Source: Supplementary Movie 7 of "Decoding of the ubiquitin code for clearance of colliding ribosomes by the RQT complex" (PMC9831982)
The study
The authors ask how the budding yeast RQT complex (the RNA helicase Slh1 with the accessory proteins Cue3 and Rqt4) recognises ubiquitinated, collided ribosomes. They combine biochemistry with high-speed atomic force microscopy (HS-AFM) of purified proteins.

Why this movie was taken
It is one of a set filming Slh1, Cue3, Rqt4 and their complexes. Here the sample is Slh1 with Rqt4, without Cue3, deposited on mica and imaged in buffer at room temperature. No cells or ribosomes are present. Slh1 contains two RecA-like helicase cassettes; Rqt4 is a zinc-finger protein. There is no fluorescent marker: the dark-to-bright orange scale shows surface height, brighter being higher. Single panel, opening with a title card reading "Slh1/Rqt4, Frame rate: 10 fps" (0.1 s per frame); a clock in seconds is printed top left and reads 15.3 s in the last usable frame. The authors say they added captions with arrows marking molecules. The scale is not stated.

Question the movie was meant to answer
How do the parts of the Slh1/Rqt4 complex look and behave over time, and how far from the centre of Slh1 does Rqt4 extend?

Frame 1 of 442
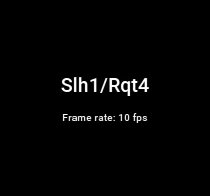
The system is two-thirds of a ribosome-rescue machine. In yeast, when ribosomes collide on an mRNA, the ligase Hel2 attaches K63-linked ubiquitin chains to the small-subunit protein uS10, and the RQT complex then uses ATP to split the leading stalled ribosome. Slh1 is the motor: a large Ski2-like helicase whose two RecA-like cassettes should form a compact, tall, two-lobed body on mica. Structural work proposes that Slh1 pulls on the mRNA to destabilise the ribosome (PMC9938168), while Cue3 and Rqt4 bind the K63-linked chain (PMC12583759).

Rqt4 is much smaller. On the ribosome its zinc finger packs against Slh1's C-terminal cassette, so the finger is probably the anchor; its PWI-like N-terminal domain and its C-terminus are too flexible to resolve (PMC9938168). These free parts would probably appear as a low, fast-moving feature tethered to Slh1, letting Rqt4 search for ubiquitin well away from the helicase core. Slh1 has a flexible part of its own, because its first 217 residues are unresolved in the same structures, so low mobile material need not all be Rqt4. Leaving out Cue3 removes one candidate.

No protein is visible yet: the frame is a title card naming Slh1/Rqt4 at 10 frames per second. The complex's shape, integrity and motion are therefore still unknown. At 0.1 s per frame, domain wandering should be trackable, but faster fluctuations will be blurred.

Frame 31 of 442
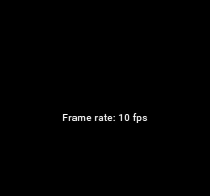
The Slh1/Rqt4 complex has still not come into view: the movie remains on its title card, now showing only the frame-rate line, so this interval says nothing about whether Rqt4 is bound, how far it reaches or how Slh1 moves. The title frames should also be left out of any timing, because the experiment's own time is carried by the printed clock, which has not yet appeared.

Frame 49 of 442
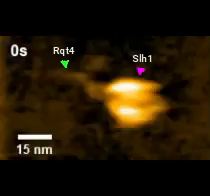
Slh1 and Rqt4 appear joined at 0 s, with Slh1 as a tall, compact body and Rqt4 reaching out from it as a low, thin, bent arm. Slh1 carries two high lobes about 11 nm apart by the 15 nm scale bar, probably its two RecA-like cassettes, although the probe broadens the body to over 20 nm across.

The captioned Rqt4 arm leaves beside one lobe through a slightly thicker base and fades roughly 35 nm from the centre of Slh1. A folded protein of Rqt4's size would span only about 5 nm, so this reach suggests a largely unfolded, flexible chain, which could let Rqt4 search for ubiquitin far from the motor. The authors' caption names the arm, and their film of Slh1 alone supports it: on the side away from its own N-terminal segment, that body reaches less than 20 nm from its centre. A faint patch near the arm has no clear connection and may be a mobile domain or background.

One time point shows reach, not motion.

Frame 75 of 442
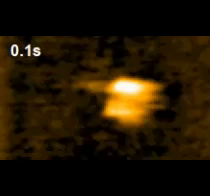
Rqt4's arm refolds its path within a single 0.1 s step while staying anchored to Slh1, the first direct evidence that it is a mobile tether rather than a rigid extension. The arm still leaves beside the same high lobe, but its bend has gone. It now runs nearly straight and fades about 25 nm from the centre of Slh1, against roughly 35 nm before. A flexible chain driven by thermal motion would do this. The missing outer part may have coiled in, lifted off the mica or moved too fast for the probe to trace, so the shorter reach need not mean a shorter chain.

Slh1 changes too: the lobe nearer the arm stays tall, while the other loses height and its outline shifts toward the arm's side. The two probable cassettes may be tilting relative to each other, though probe contact could contribute. One step cannot establish a helicase cycle, and no ATP is mentioned.

The faint separate patch no longer stands out, so it was more likely background or a transient contact.

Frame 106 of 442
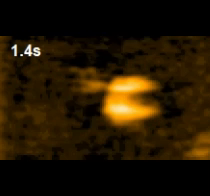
Rqt4 keeps sweeping while it stays tethered to Slh1, so the shorter reach at 0.1 s was one pose of a flexible chain. The arm is a stub at 0.2 s, reaches 30–36 nm from Slh1's centre at 0.5–0.7 s, and stretches at 0.9 s into a thin strand that fades near 45 nm. One step later it is back within about 27 nm. It extends again to about 36 nm at 1.2 s, then forms a short, forked patch. The fork is probably a chain doubled back or moving during the scan. Its root stays beside the same lobe, which implies stable binding there and would let Rqt4 sample a wide area for ubiquitin.

Slh1 remains one body, but the side away from the arm is restless. A taper projects there at 0.2–0.4 s with no cleft. By 0.5–0.7 s a cleft has opened between the lobes and a spur juts from the far lobe; a ridge then fills the cleft at 0.8–0.9 s before it reopens. In the authors' film of Slh1 alone, a low patch captioned as the N-terminal region docks and undocks in this way, and it is missing when that region is deleted. The taper, spur and ridge are therefore probably this segment in different positions. The two cassettes may also flex, and scanning could sharpen the edges.

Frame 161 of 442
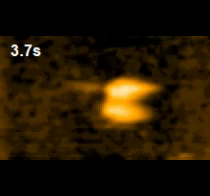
Rqt4 stays attached to Slh1 while its chain keeps changing shape, with no trend toward folding onto the motor or letting go. After the forked pose at 1.4 s, the arm reaches about 35 nm at 1.5 s, shortens at 1.7 s, and stretches to just over 30 nm at 1.8–2.0 s. At 2.2 s it thins into a strand fading near 45 nm, matching its reach at 0.9 s. It kinks outward into a diffuse patch at 2.5 s, is a stub at 2.7 s, and varies between about 25 and 37 nm afterwards. By 3.7 s it is a faint strand, clearest to about 30 nm. The fork was therefore transient, as expected of a chain moving during the scan. The outer patch could be coiled chain or a folded Rqt4 domain, but it is too indistinct to tell.

Slh1 holds its cleft open in every pose, shallower near 2.1–2.2 s and deeper before and after, with only brief spurs on its edges. Its N-terminal segment is therefore not bridging the lobes for most of this time. The lobe away from the arm is usually the taller until 3.3 s, when the body also narrows at its waist; by 3.7 s the arm-side lobe is taller. This reversal suggests the probable cassettes rock reversibly, probably thermally, although probe contact remains possible.

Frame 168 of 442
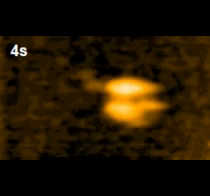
Rqt4's chain keeps exploring from the same anchor on Slh1, passing through several poses in 0.3 s. The straight strand at 3.7 s becomes a short, forked patch at 3.8 s, then a stub with a thin, offset outer strand at 3.9 s. By 4 s it is a kinked arm bending away from Slh1, fading roughly 25 nm from its centre. The fork's return and rapid loss fit a chain folding back or moving between scan lines, rather than a lasting branch.

Slh1 changes mainly in the lobe away from the arm. The cleft fills partly as that lobe broadens at 3.8–3.9 s, and at 4 s a low spur projects from its cleft side beside a sharp notch. This spur is probably Slh1's N-terminal segment swinging out from the body, as it does in the film of Slh1 alone, although a cassette tilting mid-scan could contribute; the spur lies along the scan direction, so its exact shape is unreliable. The arm-side lobe stays the taller, so the height reversal seen at 3.7 s was not single-frame flicker.

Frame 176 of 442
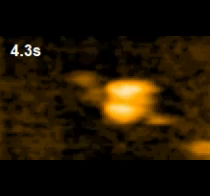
Rqt4's chain unfurls and then re-gathers while staying rooted beside the same Slh1 lobe. It reaches roughly 36 nm from Slh1's centre at 4.1 s as a faint strand with a broad base, and is a stepped thread at 4.2 s. By 4.3 s its outer part is a patch taller than the faint stretch joining it to Slh1. That height difference fits a folded Rqt4 domain on a flexible linker, though a coiled chain would look similar.

Slh1's two lobes return to similar heights as the cleft largely fills. The mid-body spur thins at 4.1 s and is gone by 4.2 s, while a low nub on the far lobe becomes a thin projection at 4.3 s, nearly detached. This favours a mobile segment over cassette tilting alone, and its low, almost separate patch looks like the N-terminal region in the authors' film of Slh1 alone.

A separate object that has come and gone at the edge of the field since about 0.5 s comes into clearer view, probably drifting protein, so not every low feature here need belong to this complex.

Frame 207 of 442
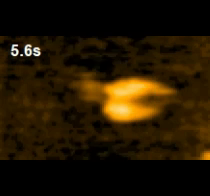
Slh1/Rqt4 now shows flexible material on both sides of the motor, and the two sides are probably different chains. Rqt4's chain varies between about 25 and 35 nm from Slh1's centre at 4.5–4.7 s, ending at 4.7 s in a faint outer patch joined by a dimmer stretch. It then gathers into a low patch, mostly within 30 nm from 4.8 to 5.6 s, still rooted beside the same lobe. The recurring outer patch modestly supports a small domain on a linker, but a coil remains possible.

On the cleft side, a knob hangs from the far lobe at 4.6 s and has gone by 4.7 s. It reappears almost detached at 5.2 s and as a separate piece about 20 nm from Slh1's centre at 5.3 s. It lies at the cleft mouth at 5.4–5.5 s and is a taper from the arm-side lobe at 5.6 s. Repeated return close to Slh1 points to a tethered segment. Slh1's N-terminal region is the likely identity, because it makes the same excursions when Slh1 is filmed without Rqt4.

Slh1's cleft is nearly filled at 4.5 and 5.0 s, open at 4.7 s and deep at 5.6 s. This fits reversible flexing, docking of the N-terminal segment into the cleft, or both. The neighbouring object stays separate.

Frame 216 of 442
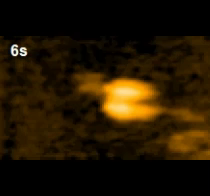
Slh1/Rqt4 shows flexible, low material on both sides of the motor again. The taper on the arm-side lobe at 5.6 s gives way to a low patch across the cleft mouth at 5.7 s, probably Slh1's N-terminal segment, which has gone by 5.8–5.9 s. At 6 s a thin strand runs from the far lobe to about 35 nm from Slh1's centre, ending near the neighbouring object at the edge of the field. The N-terminal segment of Slh1 filmed alone stays within about 27 nm, so material from the neighbour, now closer, is at least as likely here. One frame cannot decide between them.

Rqt4's captioned chain stays anchored: it kinks away from Slh1 at 5.8 s, splits into two faint branches at 5.9 s and gathers within about 30 nm at 6 s, as expected of a freely fluctuating tether.

Slh1's lobes are splayed through 5.9 s, then become shorter, closer and nearly equal in height at 6 s, consistent with the cassettes flexing, though orientation or probe contact could contribute.

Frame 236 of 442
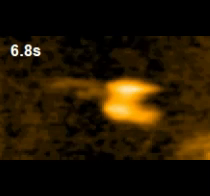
Rqt4's chain spreads out again from its usual anchor while Slh1 reopens, so the compact state at 6 s was another reversible pose. The chain stays gathered at 6.1 s, then shows faint offset strands at 6.2–6.5 s, probably one chain moving between scan lines. It bends outward to nearly 40 nm at 6.6 s, and by 6.7 s is a nearly straight thread fading 40–45 nm from Slh1's centre, among its longest reaches so far. At 6.8 s it still extends just under 40 nm, with a second, shorter stretch near the root. No distinct terminal domain is visible.

Slh1 stays blunt with a shallow cleft through 6.2 s; the far lobe then tapers outward at 6.4–6.5 s, and by 6.8 s both lobes splay around a deep cleft. This fits cassette flexing with the N-terminal segment lying along the far lobe's edge.

The long cleft-side strand vanishes by 6.1 s. At 6.2 s low material from the neighbouring object stretches to the far lobe, then withdraws without evident stable binding, which makes the neighbour the likelier source of the strand at 6 s.

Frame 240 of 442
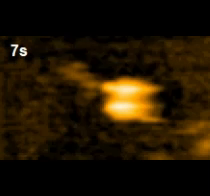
Rqt4's chain collapses and re-extends within 0.2 s without leaving its anchor on Slh1, so even its longest reach is a passing pose. The roughly 40 nm strand of 6.8 s is gathered at 6.9 s into a patch within about 25 nm of Slh1's centre, with a knob taller than the extended strand. By 7 s it stretches out to roughly 35–40 nm, now slanting away from the far lobe, with a blunt, uneven end. A chain concentrating its mass as it coils explains the knob simply; Rqt4's folded domain swinging inward is also possible, but no equally tall knob remains at 7 s.

Slh1 closes up over the same steps. Lower material fills most of the cleft by 6.9 s, and by 7 s the lobe peaks lie closer and are taller, probably through cassette flexing, though probe contact could contribute. The far lobe's broad tip shrinks to a thin spur, consistent with a mobile edge segment. Low material from the neighbouring object extends toward this spur, but no join is visible.

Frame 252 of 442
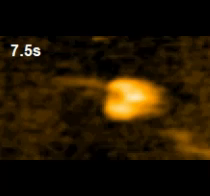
Slh1/Rqt4 puts out a compact knob on its cleft side and appears to take it back in, while Rqt4's chain keeps moving at the opposite side. At 7.1 s a thin strand from Slh1's far lobe runs toward the neighbouring object, but only for one frame and along the scan direction, so it may be probe drag. That lobe then elongates at 7.2 s, and its tip becomes a partly separated knob at 7.3 s that shrinks by 7.4 s. A gap separates the knob from the neighbour, so it is a tethered piece of this complex, and its size and place match the N-terminal region captioned in the authors' film of Slh1 alone.

By 7.5 s the knob is gone, the outer cleft has filled and Slh1 peaks there, leaving a notch on the arm side. The N-terminal segment may have docked over the cleft, or the cassettes may have closed or tilted.

Rqt4's chain gathers into a patch at 7.2 s, shortens to a faint stub at 7.4 s and re-extends to 35–40 nm at 7.5 s, as expected of a reversible tether.

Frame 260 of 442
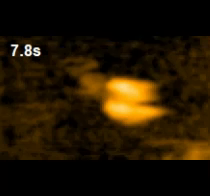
Slh1 reopens within 0.3 s, so the closed state at 7.5 s was another brief pose. The tall peak over the cleft is already lower at 7.6 s, when a taper projects from the arm-side lobe and lower material still fills the space below it. By 7.7 s that taper is gone and the far lobe carries a long, tall one instead, shrinking to a point by 7.8 s as the cleft cuts between the lobes. Slh1's N-terminal segment, released from the cleft and swinging between cassettes, would explain this, though cassette tilting would look similar. The neighbouring object stays clearly apart, which supports the segment belonging to this complex.

Rqt4's chain breaks at 7.6 s into a patch near its root and an offset strand about 40 nm from Slh1's centre. At 7.7 s it gathers into a rounded patch roughly 20 nm out, behind a dim gap. This could be a folded Rqt4 domain on a linker too thin or fast to trace, but a second patch reappears farther out at 7.8 s, so a loose coil remains equally possible.

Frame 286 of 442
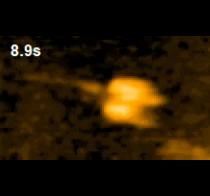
Slh1 appears to pass a mobile segment across its cleft, probably the N-terminal region, which strengthens the case for a swinging piece rather than cassette tilting alone. The far lobe's taper persists at 8 s and retracts by 8.2 s as lower material fills the cleft. A tall ridge then bridges the two lobes from 8.5 s and is the highest part of Slh1 at 8.7 s. By 8.9 s the ridge has merged with the arm-side lobe and projects from it, while the cleft reopens beside a low flap on the far lobe. The bridge lasts about 0.3 s, probably a brief docking, although cassette rotation could contribute and no ATP-driven step is shown.

Rqt4's chain stays mostly within 25–34 nm of Slh1's centre for this time, then reaches out by 8.9 s as a thin, nearly straight strand fading near 47 nm, as far as its strand at 0.9 s. Such a span supports a largely disordered chain. The thicker stretch now lies near the root and no terminal domain stands out, so the earlier outer patches were more likely transient coils.

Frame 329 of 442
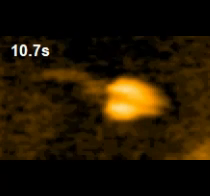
Slh1 keeps its cleft closed in every frame from 9.2 to 10.7 s, while low, mobile material repeatedly flickers out from that side. A thin projection and then a long taper extend from the far lobe at 9.0–9.1 s. The body is blunt at 9.2 s, with faint, partly detached material just beyond it. This material has gone by 9.5 s, returns as streaks at 9.7 s and lies as a separate piece at 9.8 s. It behaves like the N-terminal segment of Slh1 filmed alone. Because the cleft stays filled while the segment is outside, docking of that segment cannot be the only way to close it: the two cassettes probably also come together on their own.

A third peak sits between the lobes at 10.1 s, leans into a low taper at 10.4 s, and the body is a blunt wedge by 10.7 s, consistent with brief re-docking, though tilting remains possible.

Rqt4's chain collapses to about 23 nm at 9.2 s, throws out a thin strand to about 47 nm at 10 s, bends away within 30 nm at 10.1 s and reaches about 38 nm at 10.7 s, with its anchor unchanged. The long reach of 8.9 s was therefore also transient.

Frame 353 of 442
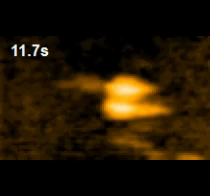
Slh1 reopens after staying closed since 9.2 s, so that state was a longer-lived but reversible arrangement. A tall, curved ridge still joins the two lobes on the cleft side at 10.8 s, then gives way to a blunt point at 11 s. By 11.2–11.3 s, projections extend from both lobes at once, while intermediate material fills the space between. At 11.4 s a compact piece sits clear of the cleft mouth, about 20 nm from Slh1's centre, and it has merged back by 11.6 s. This is most simply the N-terminal segment undocking and returning, with the cassettes separating around it. By 11.7 s the cleft is deep and the far lobe carries a long taper. Thermal motion is the simplest cause.

Rqt4's chain is gathered within about 24 nm at 11.1 s, reaches about 45 nm at 11.2 s, shortens to a stub within 28 nm at 11.3–11.6 s, and extends to about 30 nm by 11.7 s. Its anchor holds whether Slh1 is closed or open, so attachment does not depend on the cleft.

Low material, perhaps from the neighbouring object, nears the far lobe by 11.7 s without a visible join.

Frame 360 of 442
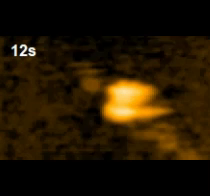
Rqt4's chain swings about its anchor, changing direction more than length. The outward strand of 11.7 s bends sharply away from Slh1's far lobe at 11.8 s, becomes a short slanting stub at 11.9 s, and at 12 s is a rounded patch about 20 nm from Slh1's centre, behind a dim gap, with faint offset streaks beyond to about 30 nm. A similar patch appeared at almost this distance at 7.7 s, so a small folded Rqt4 domain partway along a disordered chain deserves more weight than I gave it at 8.9 s. A transient coil remains possible.

Slh1 keeps the far-lobe projection throughout, blunt at 11.9 s and thin again by 12 s, while the arm-side lobe spreads toward the waist and regains height. The cleft becomes shallower without the projection leaving. If that projection is the N-terminal segment, cassette flexing is a separate motion.

The low material nearby sweeps and bends from step to step without a visible join, so the neighbour probably carries its own flexible chain, perhaps another Rqt4.

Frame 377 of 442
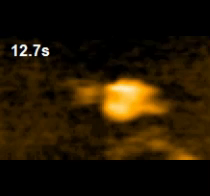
Rqt4's chain folds in and re-forms the same pose within 0.7 s. The patch loosens against Slh1's arm-side lobe at 12.1 s, shrinks to a stub at 12.2–12.3 s and spreads into faint strands by 12.5 s. By 12.7 s it is again a distinct patch about 20 nm from Slh1's centre, behind a dim gap, with a fainter strand reaching roughly 30 nm. This third return to nearly the same distance makes a small folded Rqt4 domain on a flexible chain more plausible, although the patch's disappearance between visits still allows a preferred coil. The chain now leaves Slh1 slightly closer to its waist than before.

Slh1 closes partly as its cleft fills by 12.3 s and the far-lobe projection shrinks into a short point at 12.4 s. A middle peak and the projection coexist at 12.5 s, so more than the N-terminal segment must be moving. By 12.7 s the projection is lower and set off from a rounder far lobe, while the arm-side lobe is tallest, probably through thermal tilting of the cassettes.

The neighbour's low material keeps changing shape without a visible join.

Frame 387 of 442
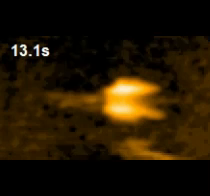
Rqt4's chain shifts where it leaves Slh1 while the motor reopens. Its patch loosens at 12.8 s, becomes a short strand at 12.9 s and a wedge at 13 s, then extends at 13.1 s as a faint, uneven thread to about 36 nm from Slh1's centre. Until 12.4 s the chain emerged beside the arm-side lobe; by 13–13.1 s it emerges at the waist between the lobes. Slh1 itself has neither moved nor turned noticeably, so the complex has not simply rotated on the mica. Structures of ribosome-bound RQT show Rqt4 touching both cassettes (PMC9938168), so one contact may have loosened and let the chain leave from a different point. The base could also have swung under the probe-broadened edge, where the true attachment is hidden. No patch stands out at 13.1 s, so a folded domain partway along remains unproven.

Slh1's cleft holds intermediate-height material at 12.8 s and stays partly filled through 13 s. By 13.1 s the middle has dropped, leaving two tall, separated lobes around a deep cleft. The far-lobe projection persists throughout, so it need not dock for the cleft to fill, supporting thermal cassette flexing as a separate motion.

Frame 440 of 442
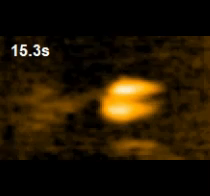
Rqt4 remains tethered to Slh1 to the end of the record, but it now works from a new exit point and reaches farther. From 13.2 s the chain leaves Slh1 near the waist or the far lobe, never again settling beside the arm-side lobe. Its usual reach rises from about 30 nm before to about 44 nm. It hangs past the far lobe at 13.5 s, slants out beyond 40 nm at 13.7 s, and reaches nearly 50 nm at 13.9, 14.2–14.3 and 15.1 s. The field ends about 56 nm from Slh1's centre on that side, so longer excursions could be lost. Freeing part of Rqt4 that had lain against the arm-side lobe would explain both changes, but a weaker hold on the mica is also possible. An outer patch recurs at very different distances, near 28 nm at 13.8 s, 41 nm at 14 s, 21 nm at 14.7 s and 38 nm at 14.9 s. This weakens the case for a domain fixed at one distance; a small folded domain on a flexible linker remains possible, as does a moving coil.

Slh1's N-terminal segment looks detached beside the cleft at 13.8 s but rejoins the body by 14.2 s. The neighbour is out of view at 13.8 s, so the piece belongs to this complex. A middle ridge at 14.9 s gives way to two tapered lobes by 15.3 s, consistent with continued reversible flexing and no sign of a directed helicase cycle.

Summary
Slh1 is the helicase motor that other work links to splitting collided ribosomes, and Rqt4 helps it recognise ubiquitin. Here the two behave as a compact, two-lobed motor carrying two kinds of mobile material. From 0 to 15.3 s, Slh1 stays one body on mica, its lobes (probably the RecA-like cassettes) about 11 nm apart at 0 s. The captioned Rqt4 chain was never seen to detach. It changes pose within 0.1 s, for example gathering to about 24 nm from Slh1's centre at 6.9 s and stretching to about 47 nm at 8.9 s. Near 13 s its exit point shifts from beside one lobe to the waist or far lobe, stays there, and its reach grows. Such motion could let Rqt4 search for ubiquitin widely while Slh1 stays put, although no ubiquitin is present to test this.

On the opposite side, a short segment docks, projects and briefly separates (4.3, 5.3, 11.4, 13.8 s). It is probably Slh1's N-terminal region: the authors caption such a patch in Slh1 alone, and it is missing from Slh1 lacking that region. Slh1's cleft there is open at 3.7 and 6.8 s, filled from 9.2 to about 11 s, deep at 11.7 s and open at 15.3 s. Thermal motion explains these changes most simply; no directed, ATP-driven cycle is evident.

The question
The movie answers for one complex. Slh1 forms a tall, two-lobed body, and Rqt4 is a low, flexible chain. Its visible reach from Slh1's centre is typically about 29 nm before 13 s (mostly 24–37 nm) and about 44 nm afterwards. The longest poses are near 45–50 nm (0.9, 8.9, 10, 13.9 and 15.1 s). Distances are approximate, because the probe broadens edges, faint ends may be lost, and the field ends about 56 nm from Slh1's centre. The assignment to Rqt4 rests on the caption, the absence of Cue3, and the authors' film of Slh1 alone, which shows no such arm on the side away from its N-terminal segment. One molecule cannot give a typical reach.

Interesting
1. Rqt4's exit point and reach change together near 13 s and do not return. Rqt4 touches both Slh1 cassettes on the ribosome (PMC9938168), so loss of one contact may have freed more chain. Confidence is high for the change, low for the cause. Many molecules, longer records and mutants of each contact would test it.

2. Rqt4's chain sometimes gathers into a patch, near 20 nm at 7.7, 12 and 12.7 s but 38–41 nm at 14 and 14.9 s. This could be a folded domain or a moving coil. The zinc finger is a poor candidate, because it packs against Slh1; the flexible PWI-like N-terminal domain is a better one (PMC9938168). Confidence is low. Deleting or tagging that domain and measuring patch height would test it.

3. Slh1's cleft can be filled while its N-terminal segment is outside (9.2–9.8 s), so segment docking alone does not explain closure; the cassettes probably flex as well. Slh1 lacking the N-terminal region shows a smoother outline with little cleft, so both probably shape it. Confidence is moderate. Crosslinked cassettes, varied probe force and added ATP or RNA could separate them.

